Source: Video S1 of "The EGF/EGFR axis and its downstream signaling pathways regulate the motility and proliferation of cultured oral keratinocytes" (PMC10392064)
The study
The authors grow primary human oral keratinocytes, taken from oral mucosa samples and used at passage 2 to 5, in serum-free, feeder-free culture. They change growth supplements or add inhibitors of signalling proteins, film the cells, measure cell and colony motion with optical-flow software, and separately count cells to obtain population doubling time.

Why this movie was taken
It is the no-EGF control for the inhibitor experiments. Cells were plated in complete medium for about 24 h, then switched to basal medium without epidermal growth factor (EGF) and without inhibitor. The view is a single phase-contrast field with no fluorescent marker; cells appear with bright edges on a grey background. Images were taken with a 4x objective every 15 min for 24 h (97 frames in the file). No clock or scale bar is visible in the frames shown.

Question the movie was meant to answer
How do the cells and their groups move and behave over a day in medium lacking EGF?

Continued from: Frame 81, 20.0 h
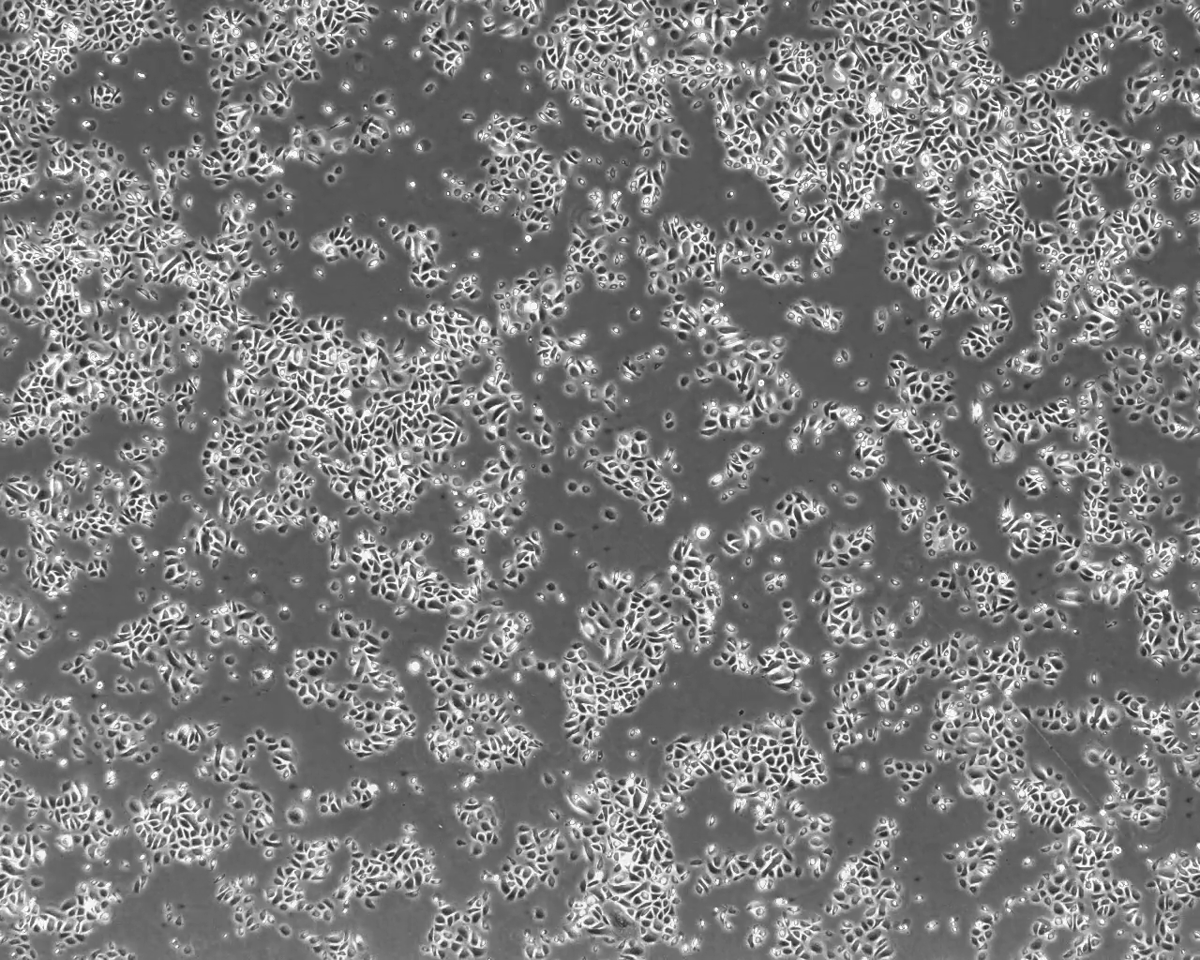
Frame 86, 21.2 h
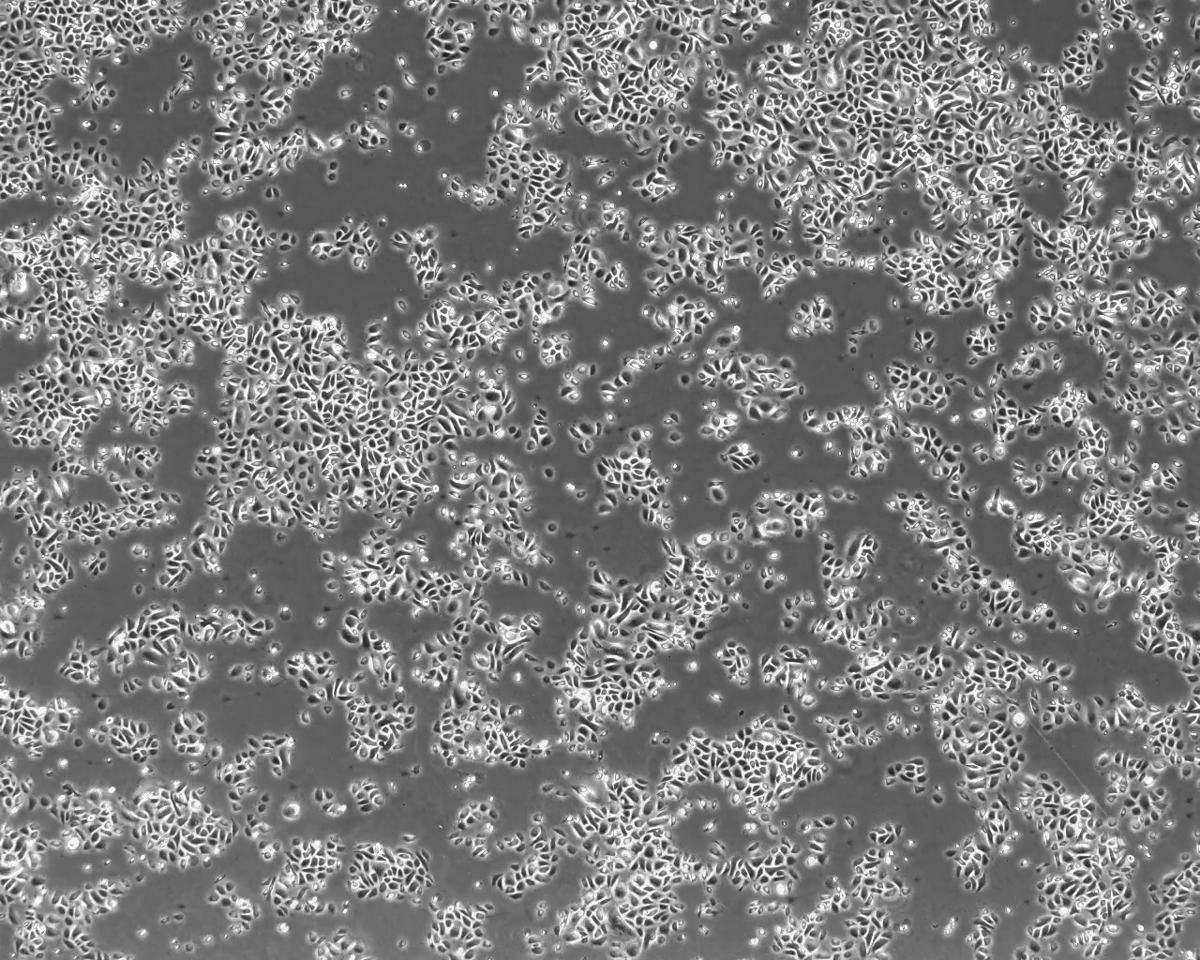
Without added EGF, the keratinocytes rebuild a contact they had lost little more than an hour before. Below the crowded upper right, the tip of the sheet and the colony beside it approach by about 20.8 h and join through a narrow bridge by 21.0 h, enclosing the pocket again; by 21.2 h cells occupy much of it. Lamellipodia probably meet across the gap and re-form cadherin contacts, though the earlier failure shows that such a bridge need not last. The same colony loses its lower tail from about 20.5 h and becomes more compact, so joining and release occur on different sides of one group.

Farther down, separate small clusters link into a diagonal chain by about 20.8 h and still hold at 21.2 h. The large central-left colony packs more densely, and cells off its upper right close into a continuous arm.

Movement shows no clear slowing or shared direction, fitting sustained basal motility. At the upper left, a flat cell beside a group rounds up at 20.0 h and is two small cells by 20.2 h, so new cells still join the groups from within.

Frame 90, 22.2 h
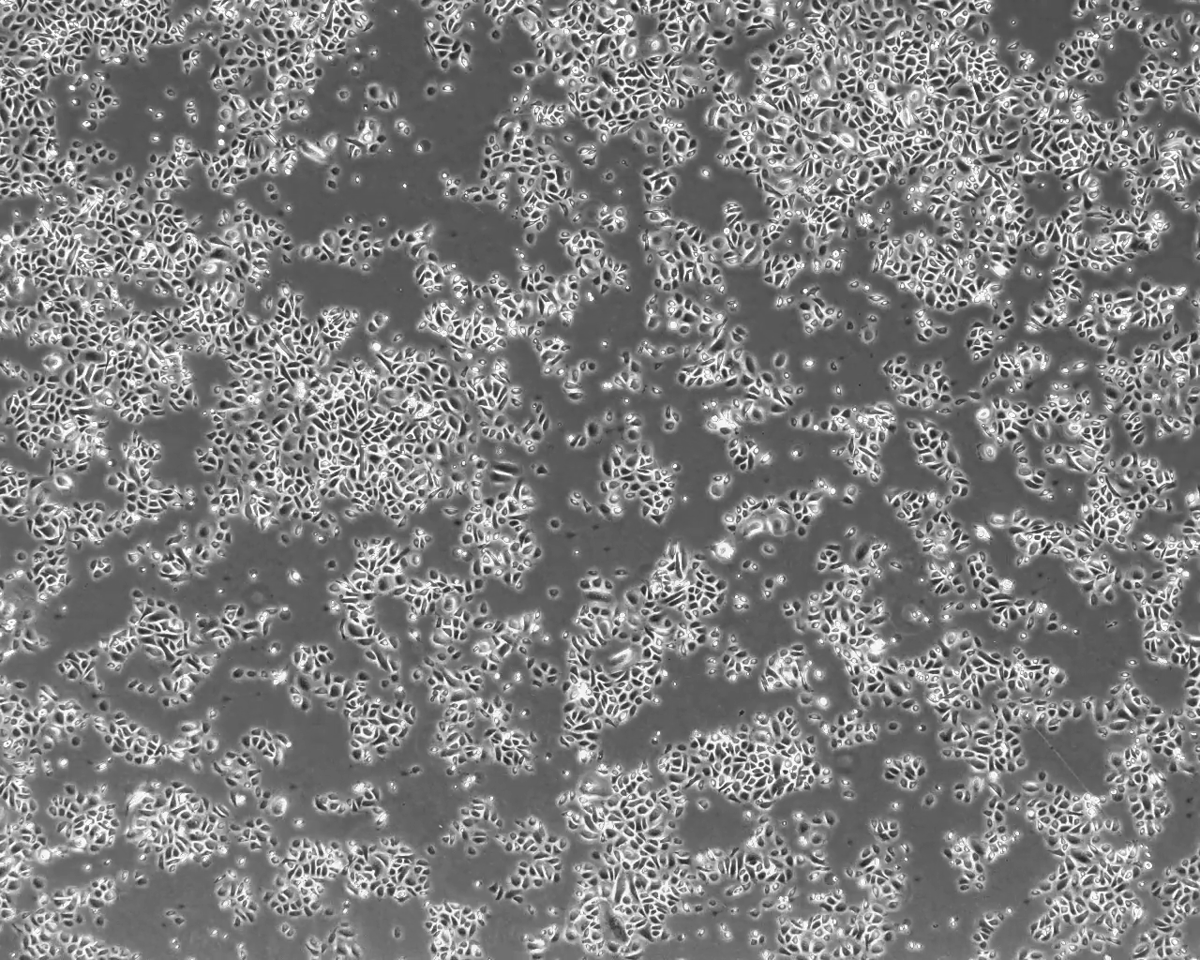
Without added EGF, the keratinocytes again fail to keep a narrow bridge. Below the crowded upper right, the link that re-formed by 21.0 h between the sheet's tip and the neighbouring colony thins to a few loose cells by 21.8 h and is gone by 22.0 h. The colony rounds into a compact mass, still held to the sheet above, as the pocket reopens on its left. This second failure at the same flank fits contractile pull on a few immature cadherin contacts, though cells crawling back on either side could also break it.

The large central-left colony makes broader contact with the colony on its upper left, reducing the gap between them to a smaller pocket. Below it, cells join two groups through a downward limb, and near the lower left two adjacent islands merge into one continuous band.

Joining and release therefore continue together past 22 h, at a similar pace and without shared direction, consistent with sustained basal motility. At the lower left, a cell on an island's edge rounds up at about 21.0 h and yields two small daughters by 21.5 h, so division continues alongside the merging.

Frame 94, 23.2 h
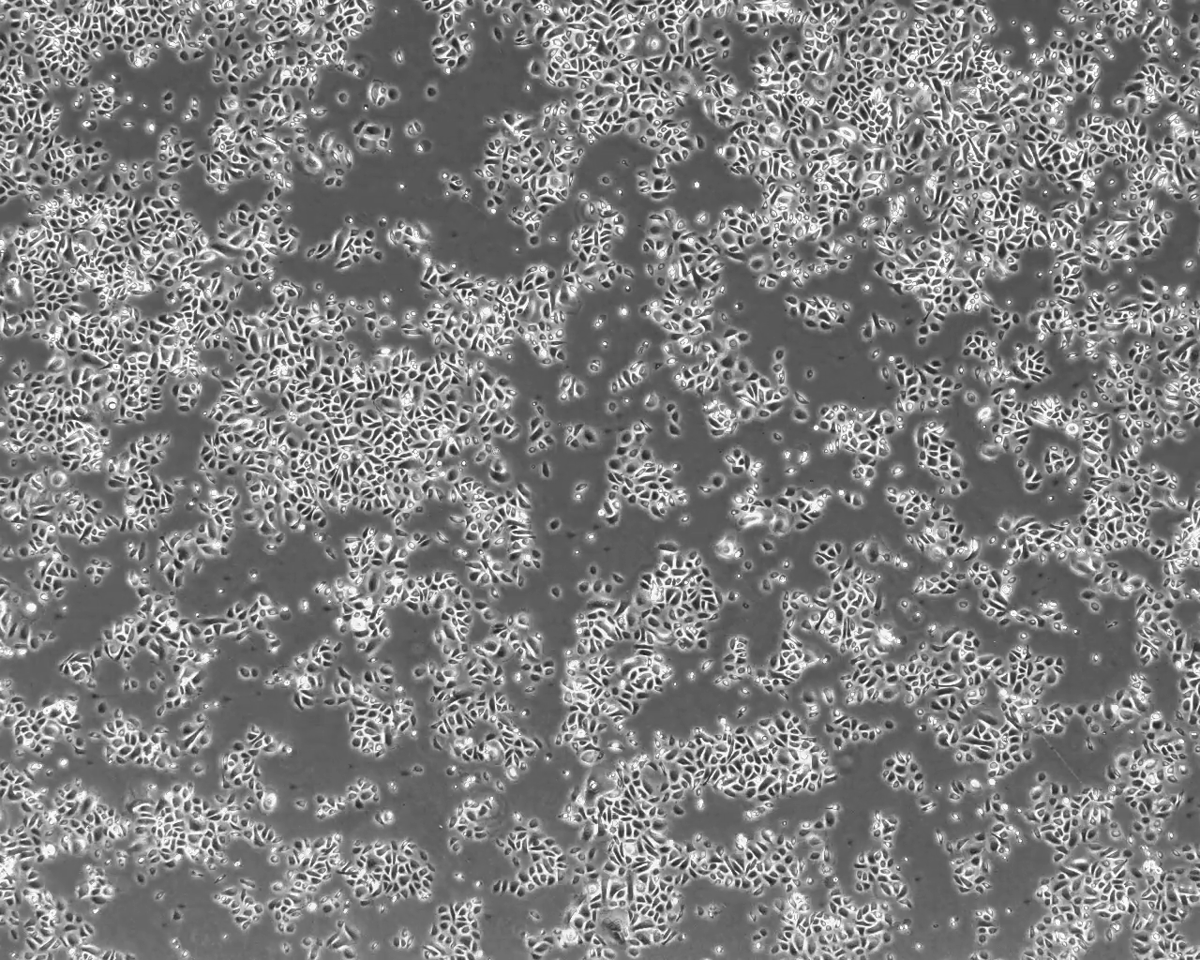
Nearly a full day after EGF was removed, the keratinocytes still exchange neighbours at much the same pace. The colony below the crowded upper right, rounded at 22.2 h, tapers from about 22.8 h into a wedge with a narrow tip of cells over open substrate. It stays broadly joined to the sheet above, so edge cells probably crawl outward while cadherin contacts hold their followers.

Farther down on the right, a colony releases a small compact cluster by about 22.8 h and persists as a crescent around it. Cohesion is therefore strong enough to keep each piece intact while the contacts between them fail. At the large central-left colony the balance tips the other way: its lower right chain gains broader contact with the main body, and the arm off its upper right packs into a denser band.

This fits sustained basal motility, possibly through autocrine receptor and integrin signalling. Groups remain local, and they still grow by division: on the right, a cell in a small group rounds up at about 22.8 h and small paired cells lie there by 23.2 h.

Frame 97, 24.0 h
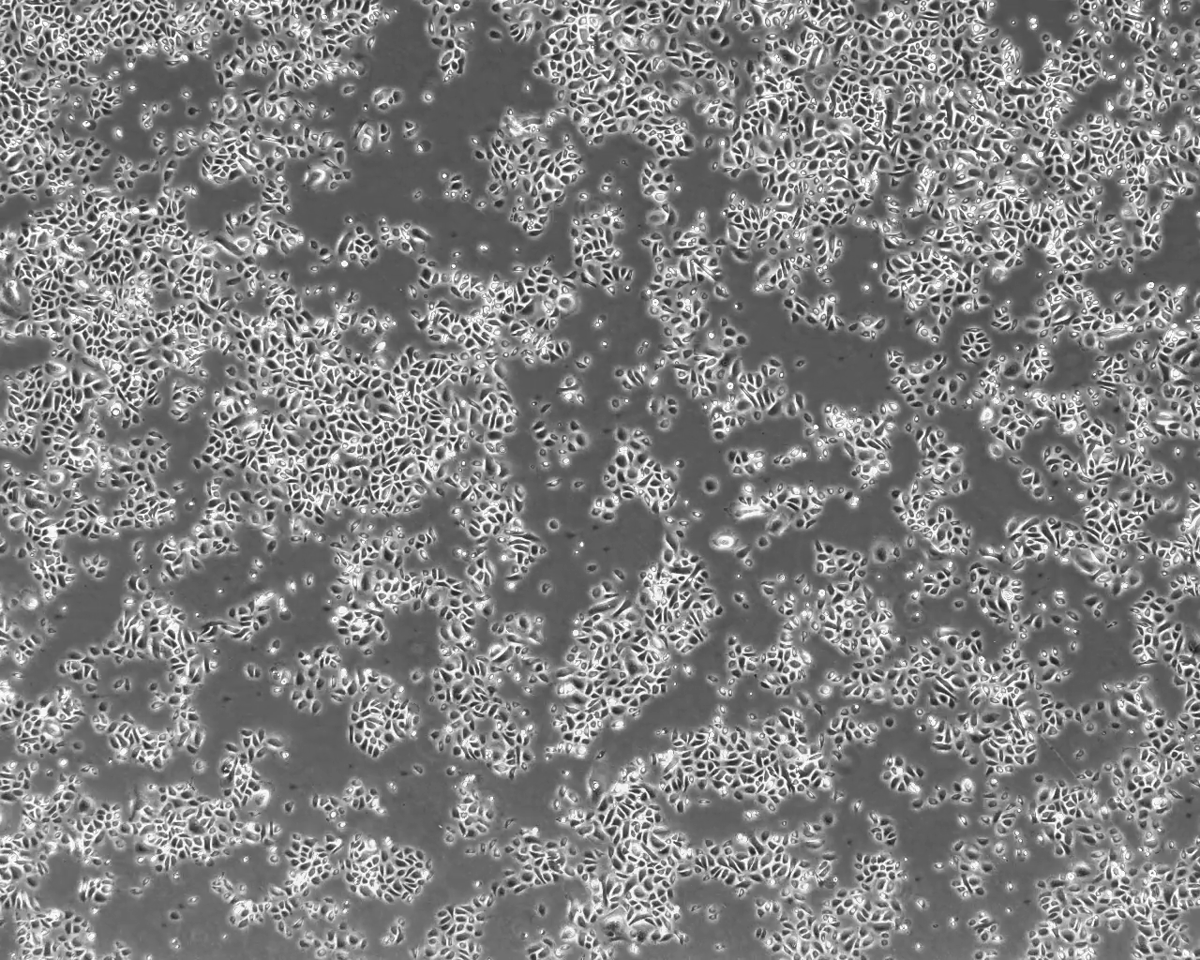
At the end of the day without added EGF, the keratinocytes are still breaking and remaking contacts. The wedge-shaped colony below the crowded upper right keeps its tip at 23.5 h, then rounds up by 23.8 h, leaving only a few cells below. Its outward advance therefore did not become migration; contraction through junctions, or tip cells crawling back, could explain this. The compact cluster released from the crescent farther down partly regains contact on its right by 24 h, while a few cells stay apart.

Nearby, two islands join into a curved band. In the lower-central colony, lobes merge into a broad diagonal band as its lower end parts from the group beneath, so cohesion and release act together again.

Over 24 h, these cells sustain local, undirected motility at a steady pace while they proliferate: occupied substrate rises from about 38% to 67%, cells stay as compact as at the start, and cell number therefore rises about 1.8-fold. Small islands have merged until one connected patch holds nearly half of the occupied area, although no stable, gap-free sheet forms. Autocrine receptor ligands, integrin signalling and signalling carried over from complete medium could all contribute; the movie does not separate them.

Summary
Oral keratinocytes balance traction at their free edges against cohesion with neighbours, probably through actin-driven lamellipodia, integrins, cadherin junctions and actomyosin tension; none of these was labelled. At 0 h the cells sit mostly in small islands. Without added EGF they crawl and exchange neighbours in no shared direction. An open ring links by 7 h and loses a side around 8 h; the large central-left colony recruits neighbours by 11.5 h, loosens at 14 h and closes up again by 15.2 h. Some single cells also cross bare substrate and join other groups.

The cells divide throughout. Flat cells round up, brighten and become two daughters within about an hour, clearly so at 2.3–2.8 h, 7.8–8.5 h, 16.0–16.8 h and 19.0–19.8 h. Occupied substrate rises from about 38% to 67% while area per cell stays nearly constant, so cell number rises about 1.8-fold. Islands merge until the largest connected patch grows from 9% to about half of the occupied area. Contacts turn over locally while the population fills in.

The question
Without EGF, the keratinocytes remain motile for the full 24 h, mainly as cohesive groups that stretch, round up, merge and split. Within groups, cells shift by roughly a seventh of a cell diameter per 15 min on average, with no slowing and no common direction. Over the day, islands coarsen into larger connected patches, as the 0, 9, 15.2, 20 and 24 h frames show; the 14–15.2 h and 18.8–22.2 h intervals show the reversible contacts best.

The paper's movie with 1 ng/mL EGF gives the comparison. At similar coverage (about 40–50%), EGF-treated cells move nearly twice as fast, and their number rises about 2.4-fold. Added EGF is thus associated with faster movement and growth, but neither requires it over this day. This rests on one field per condition with different starting densities; the colony counts are estimates from phase contrast.

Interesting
1. Cells continue to divide and move without added EGF. Autocrine ligands are a candidate, since cultured keratinocytes make TGF-alpha (PMC2247118). Yet in the movie with EGF plus an EGF-receptor inhibitor, cells still move at least as fast as here and increase about 1.7-fold, so residual motility and growth may not depend wholly on the receptor, or the inhibition may be incomplete. I am confident of growth and motility, not of their source. Test with ligand-blocking antibodies, phospho-EGFR and ERK blots, and longer starvation.

2. Below the crowded upper right, one colony loses contact with the sheet on the same flank twice, by 19.8 h and by 22.0 h. Junctions there may stay immature, perhaps because the medium is low in calcium, which the background does not state. I am confident of the events, not the cause. Test with labelled E-cadherin, raised calcium and myosin inhibition.

3. A large, bright, rounded cell just above the lower-central colony stays in place from 0 to about 17 h while neighbours rearrange; a similar cell then shifts slightly around the same spot to about 21 h. It could be differentiating or dying, and it never divides while it can be followed. My confidence that it stays put to 17 h is high, its identity low. Test with involucrin staining and a viability dye.

